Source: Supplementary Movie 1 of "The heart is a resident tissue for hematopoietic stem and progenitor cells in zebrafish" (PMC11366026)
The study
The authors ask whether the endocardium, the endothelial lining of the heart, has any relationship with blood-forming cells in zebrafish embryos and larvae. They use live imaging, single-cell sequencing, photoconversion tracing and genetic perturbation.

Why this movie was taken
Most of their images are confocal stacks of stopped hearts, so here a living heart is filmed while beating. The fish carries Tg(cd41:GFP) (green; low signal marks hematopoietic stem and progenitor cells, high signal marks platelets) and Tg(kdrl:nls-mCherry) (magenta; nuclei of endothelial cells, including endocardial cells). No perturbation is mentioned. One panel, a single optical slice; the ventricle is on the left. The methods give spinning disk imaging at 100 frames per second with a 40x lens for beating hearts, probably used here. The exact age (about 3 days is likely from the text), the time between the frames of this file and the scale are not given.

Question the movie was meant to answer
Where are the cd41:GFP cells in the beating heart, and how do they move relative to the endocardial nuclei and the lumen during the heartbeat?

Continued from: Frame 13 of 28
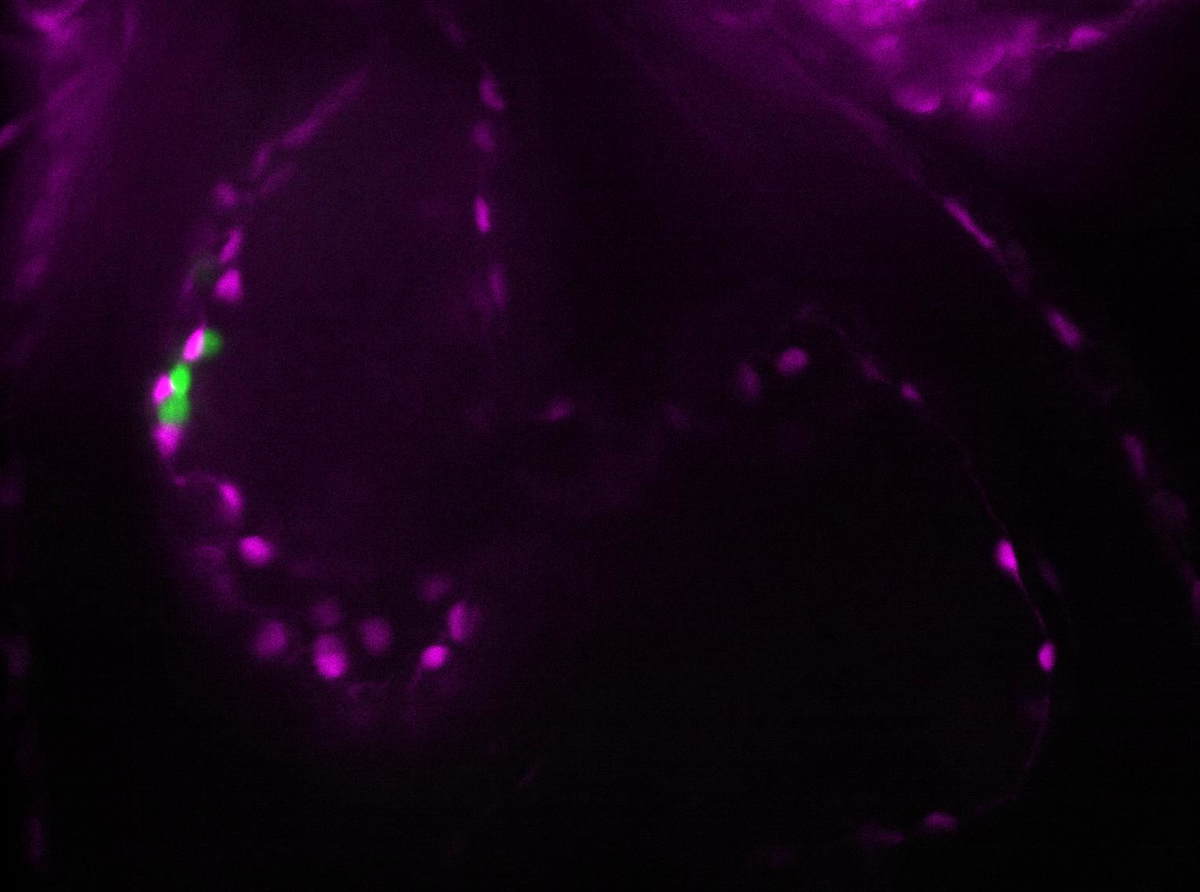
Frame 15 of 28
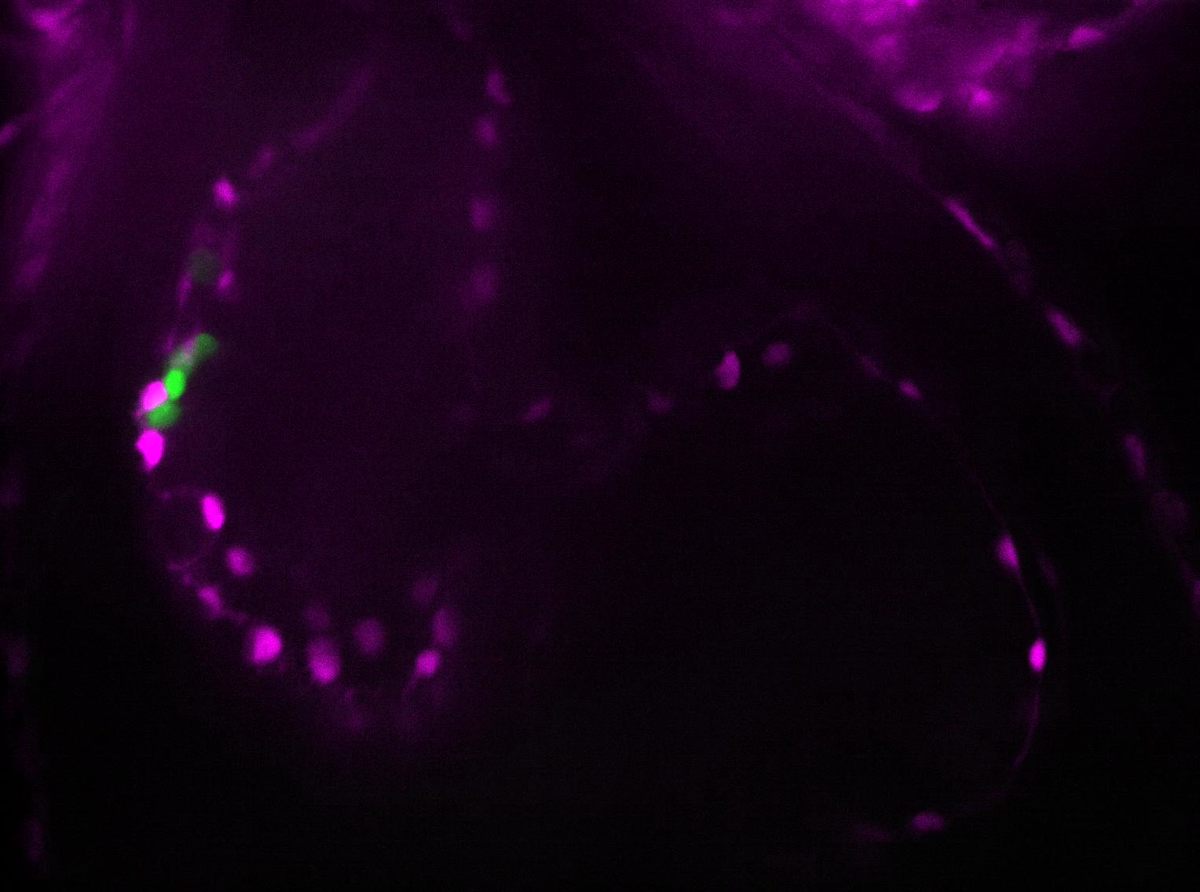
The ventricle has passed its baseward peak and is probably at the turn from systole to early relaxation. The outer-wall endocardium reverses, moving outward and toward the apex, while nuclei near the outflow stay almost fixed and the apex descends slightly. The inner wall and atrioventricular junction shift the same way as the outer wall, so the chamber is swinging back and lengthening a little rather than clearly widening. The atrial roof barely changes, with no sign yet of a new atrial contraction.

Below the cd41:GFP cluster, endocardial processes now enclose the dark pocket almost completely, and nuclei sharpen on its outer side. This looks more like lining wrapped around an unlabelled trabecula in section.

The cd41:GFP cells reverse with their neighbours, apical members moving furthest as the nuclei do, which favours attachment. Fainter cd41 signal appears over a fading nucleus in the chain, either another cell or part of the uppermost one. The brightening dim cell now lies between inner and outer endocardial signal, supporting a position within a fold.

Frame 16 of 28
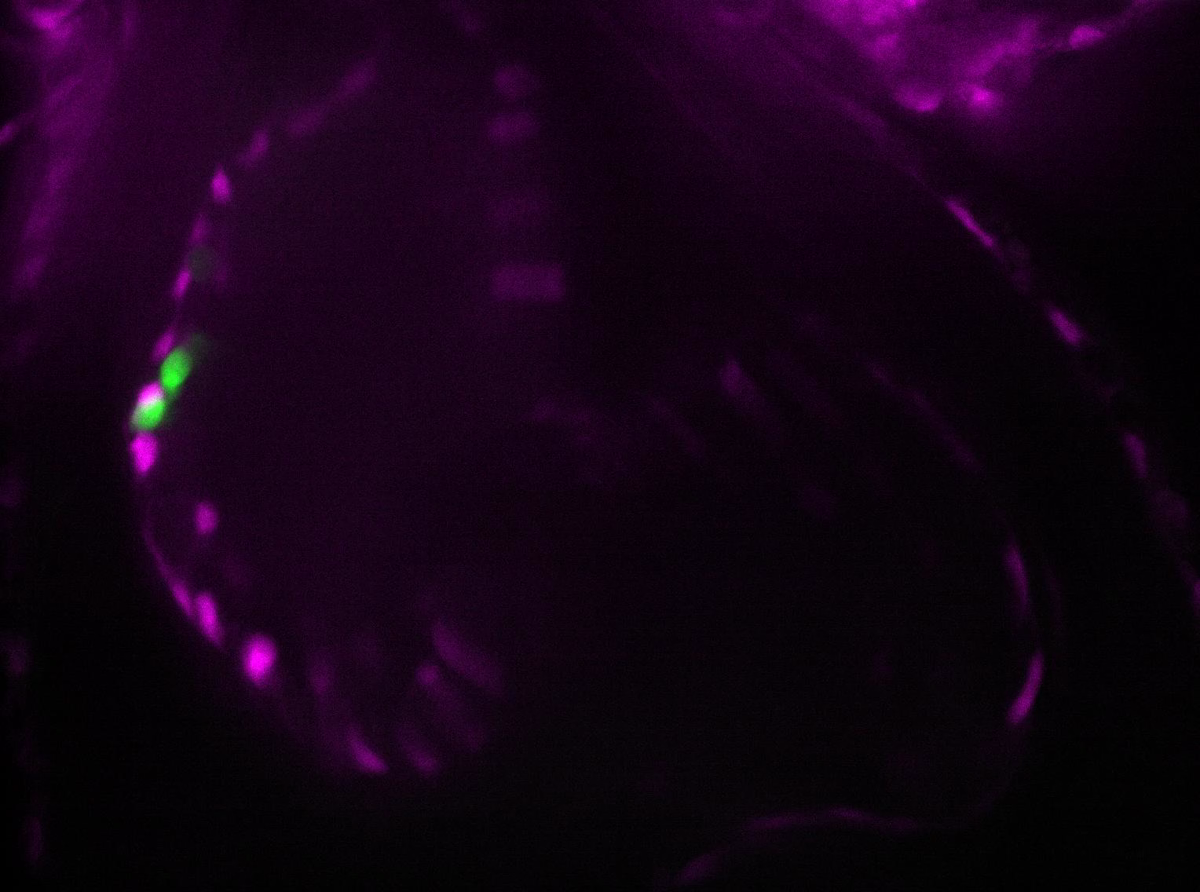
The atrium has probably begun its next contraction, driving blood into the relaxed ventricle. The atrial roof drops toward the lumen while the ventricle's inner wall, atrioventricular junction and apex all move outward. These nuclei streak along their direction of travel because they move during the exposure, so filling is fast here after the quiet turn before it. Early passive filling could contribute, but would not by itself explain the dropping roof.

The outer ventricular wall moves much less. Near the apex its lining goes from kinked around the dark pocket to a taut line, and the luminal nuclei fade, so filling probably flattens the fold; a luminal nucleus remains, so a trabecula is still possible.

The cd41:GFP cells stay against this wall during inflow. The endocardium has the layout of frame 4, but only two bright bodies are distinct, as in frame 5. The GFP image therefore runs part of a frame ahead of the nuclei compared with the last beat, so the reporters were probably not recorded at the same instants. Overlap of the lower cell with a nucleus is thus not evidence about co-expression, and the dim cell's side relative to the lining is uncertain while the wall moves fast.

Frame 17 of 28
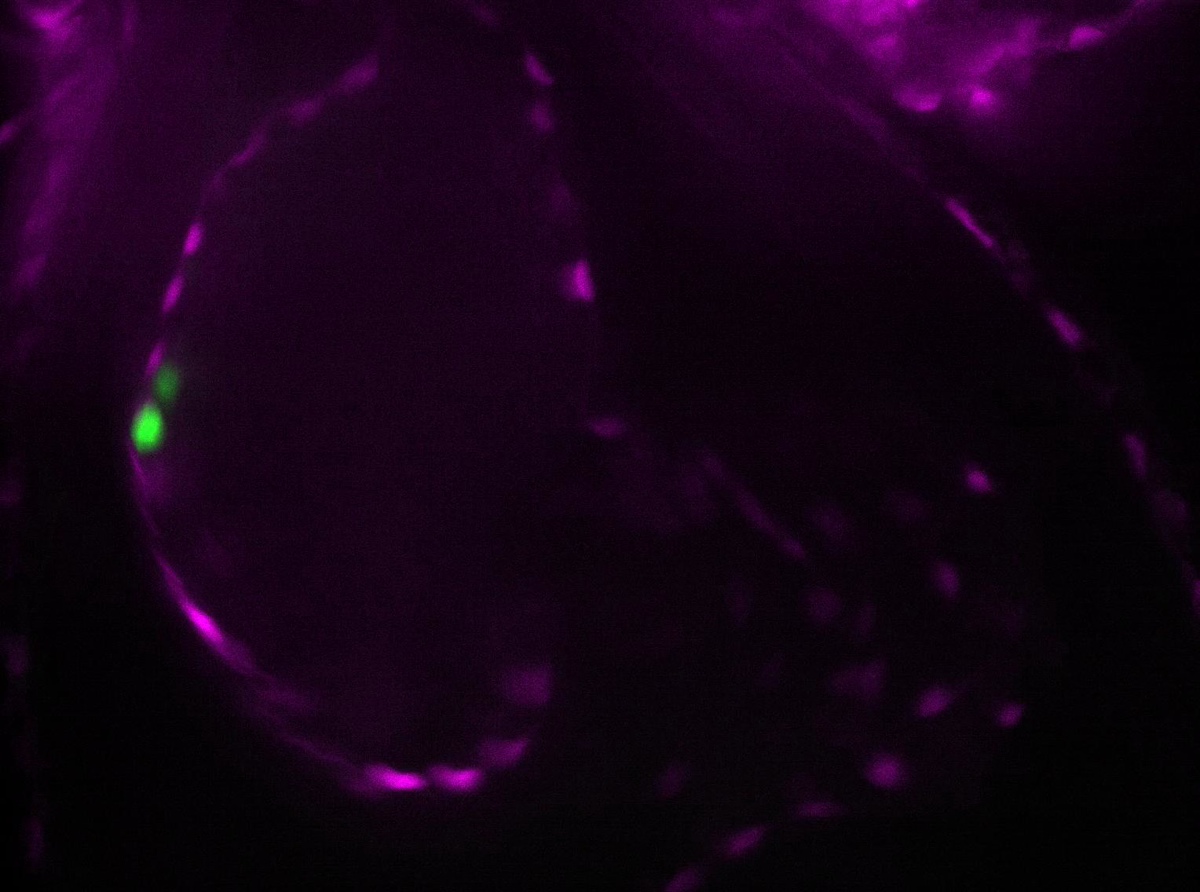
The atrium is now strongly contracted and the ventricle is approaching full. The atrial roof has collapsed, and its endocardial nuclei crowd into a small, scattered patch as the folded wall enters the slice. The ventricle's inner wall and atrioventricular junction have moved well outward. Inner-wall nuclei are compact again, so this wall is probably slowing.

The ventricular lining forms one smooth contour at the apex, and the last luminal nucleus has nearly vanished. Filling probably flattens the fold, though a trabecula leaving focus remains possible. Elongated apical nuclei could reflect stretch, sliding during exposure, or both.

Both bright cd41:GFP cells shift outward and apexward with the wall, despite inflow. The lower stays bright while the nucleus that overlapped it disappears; with reporters that are not time-locked, this cannot decide between apposed cells and co-expression. The upper dims and the faint cell vanishes, as around the previous peak filling but slightly earlier relative to the wall. This beat-locked repetition favours attached cells leaving focus over detachment.

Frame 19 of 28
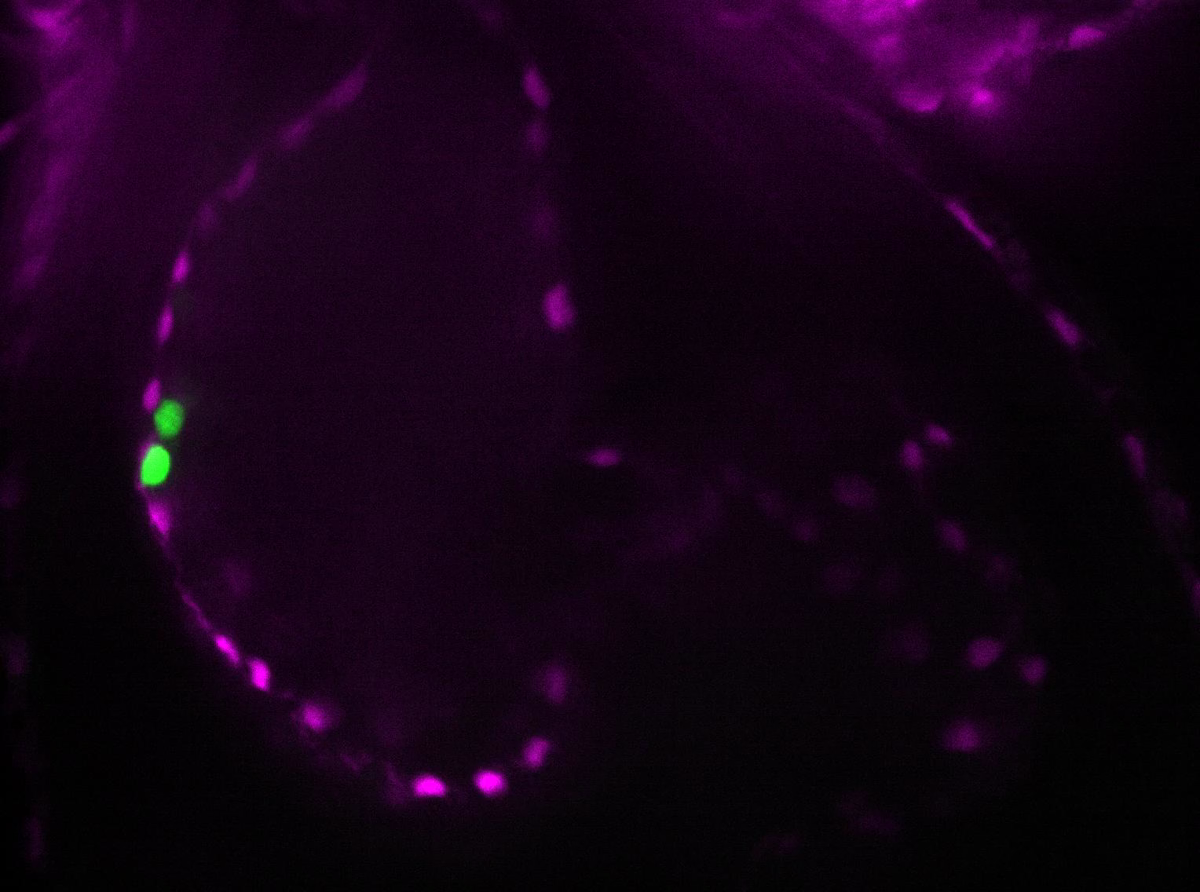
The ventricle passes its fullest point and probably enters early systole while the atrium turns from contraction to relaxation. The inner wall first slides apexward and then moves inward, whereas the apex settles after a short lateral shift. Atrial nuclei first gather near the atrioventricular junction and then reappear along a wider arc. The same sequence marked early atrial relaxation in the previous beat.

The apical endocardial nuclei become compact while the ventricle is still nearly full, so their earlier elongation was mostly blur from sliding, not stretch. Fine apical processes kink again, as expected if the lining slackens over shortening myocardium. A faint luminal nucleus sharpens slightly, so a trabecula may persist there even at full volume.

Both bright cd41:GFP cells slide apexward with the lining, the lower by about three quarters as far as the nucleus above it, and they draw slightly closer together. In the previous beat the lower cell moved at least as far as that nucleus, so the difference probably comes from the shifting timing of the two reporters rather than slipping along the wall; anchorage is still favoured. The upper dims and then brightens on the luminal side of the lining, consistent with return to focus. The dim cell has not clearly returned.

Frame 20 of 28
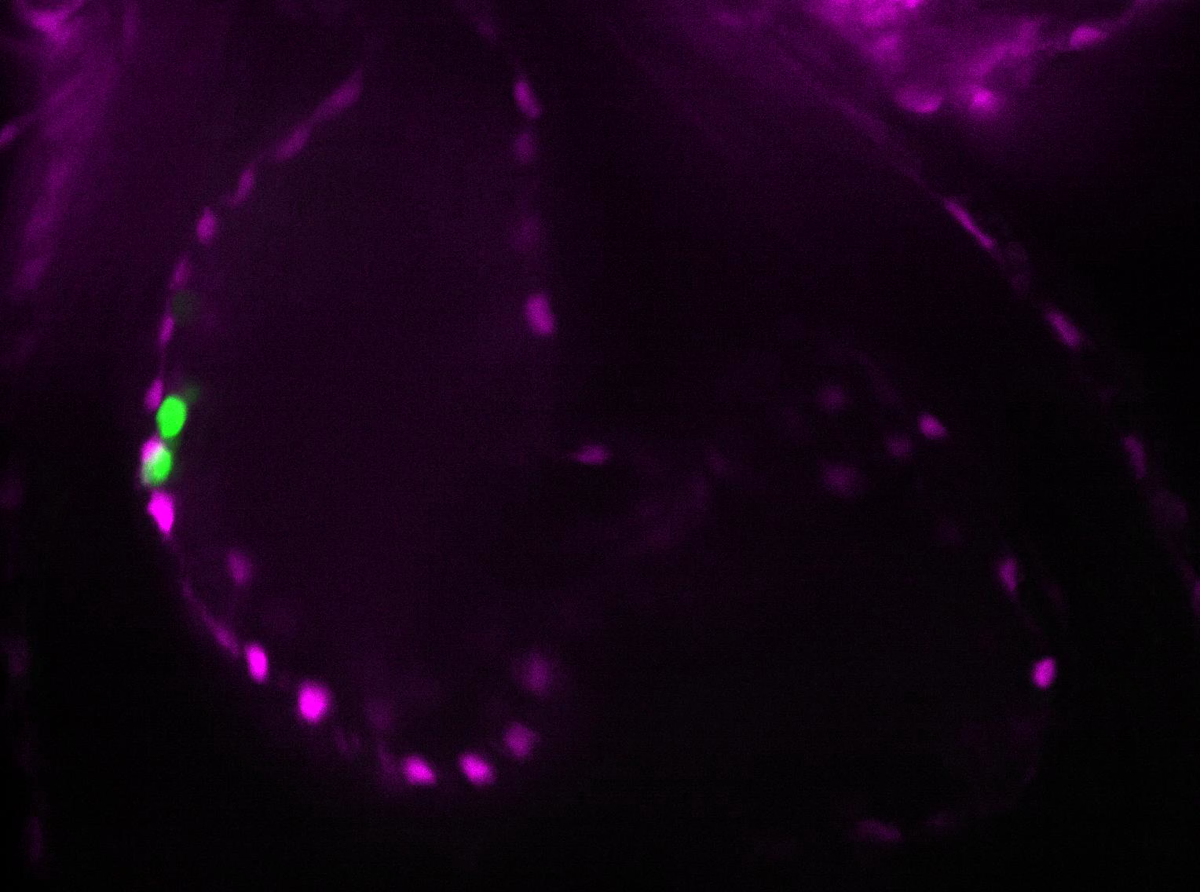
The ventricle is now clearly in systole while the atrium relaxes and refills. The apical endocardium rises toward the base and the inner wall moves inward, but the outer wall beside the cd41:GFP cells barely moves, so early shortening is again uneven. Atrial nuclei regain a broad, thin arc as the wall unfolds. A luminal nucleus below the cluster sharpens as the chamber shrinks, matching the previous beat and fitting either a fold around a trabecula or tissue re-entering the slice.

The two bright cd41:GFP cells almost hold their place while blood is probably being ejected. The upper brightens, the lower dims, and an endocardial nucleus reappears partly overlapping the lower. The dim cell also returns just luminal to its usual neighbouring nuclei. Recurrence at the same sites and nearly the same phase favours attached cells cycling through focus, making detachment of the dim cell unlikely. Because the reporters slip in time against each other, the overlap does not tell close stacking from co-expression.

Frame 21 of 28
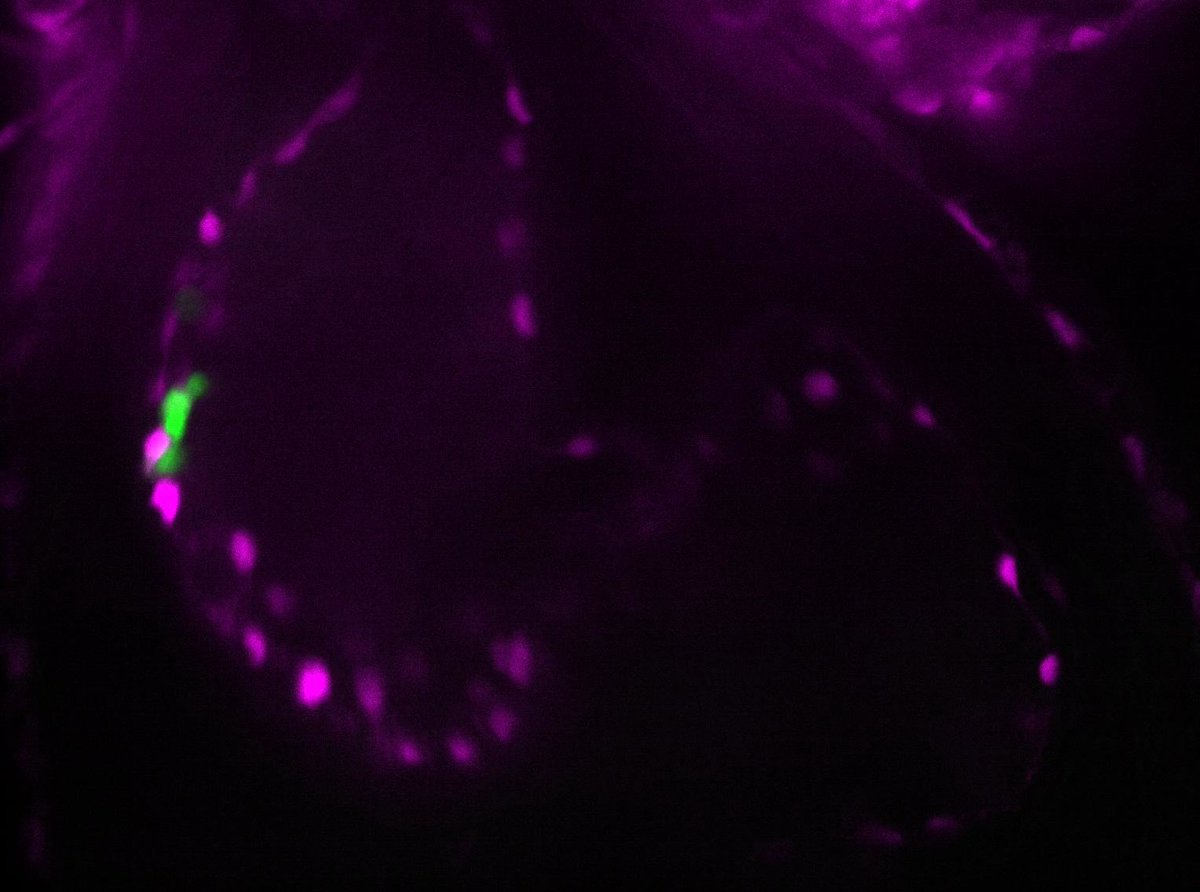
The ventricle keeps shortening while the atrium keeps refilling. The apical endocardium rises toward the base and the inner wall moves inward, whereas nuclei near the outflow hardly move and those beside the cd41:GFP cluster move only modestly, repeating the last beat's graded shortening. Luminal nuclei below the cluster and at the apex sharpen as the fine outer lining fades. Their return at the same phase fits lining refolded around trabeculae, or the same tissue re-entering the slice.

The cd41:GFP cells shift inward and baseward with the wall. A small third cell reappears at the luminal, outflow end of the upper one. The endocardium now matches frame 9, when this cell was barely visible, while the GFP pattern is closer to frame 10. The GFP image thus still runs ahead of the nuclei, so the cells' new position against their neighbours is not true slippage, and the change in overlap at the lower cell says nothing firm about co-expression. Faint endocardial nuclei return luminal to the dim cell, reviving the possibility that it lies in a fold that opens during filling.

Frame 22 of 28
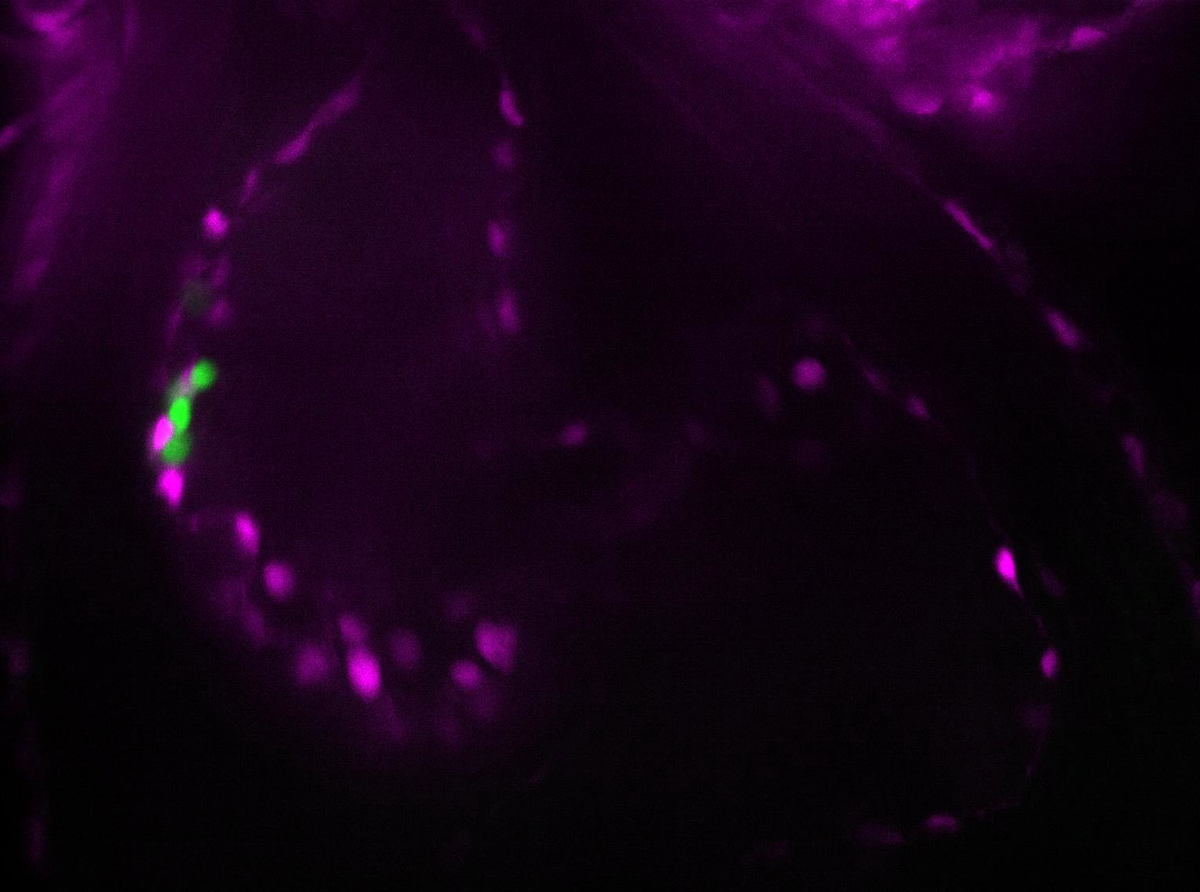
The ventricle is in mid-systole, still shortening toward its outflow end while the atrium refills. Apical endocardial nuclei rise most, those beside the cd41:GFP cluster less and those near the outflow least; the inner wall moves inward, and the atrioventricular junction and atrial roof lift with it. Outer apical nuclei fade as luminal ones sharpen, and a fine process again arches over the dark pocket below the cluster. This fits lining gathered around a trabecula, although tissue is also crossing the slice.

The cd41:GFP cluster moves baseward with the wall and resolves again into three bodies; the one at its outflow end is now bright, round and distinct, so it is most likely a separate cell. Fainter cd41 signal lies just below it, over a dim nucleus; it could be a fourth cell, and its overlap with the nucleus is not interpretable while the two reporters are out of step. The dim cell moves with its neighbours as the endocardial nucleus on its luminal side sharpens, again suggesting a fold. Shared motion during probable ejection favours attachment.

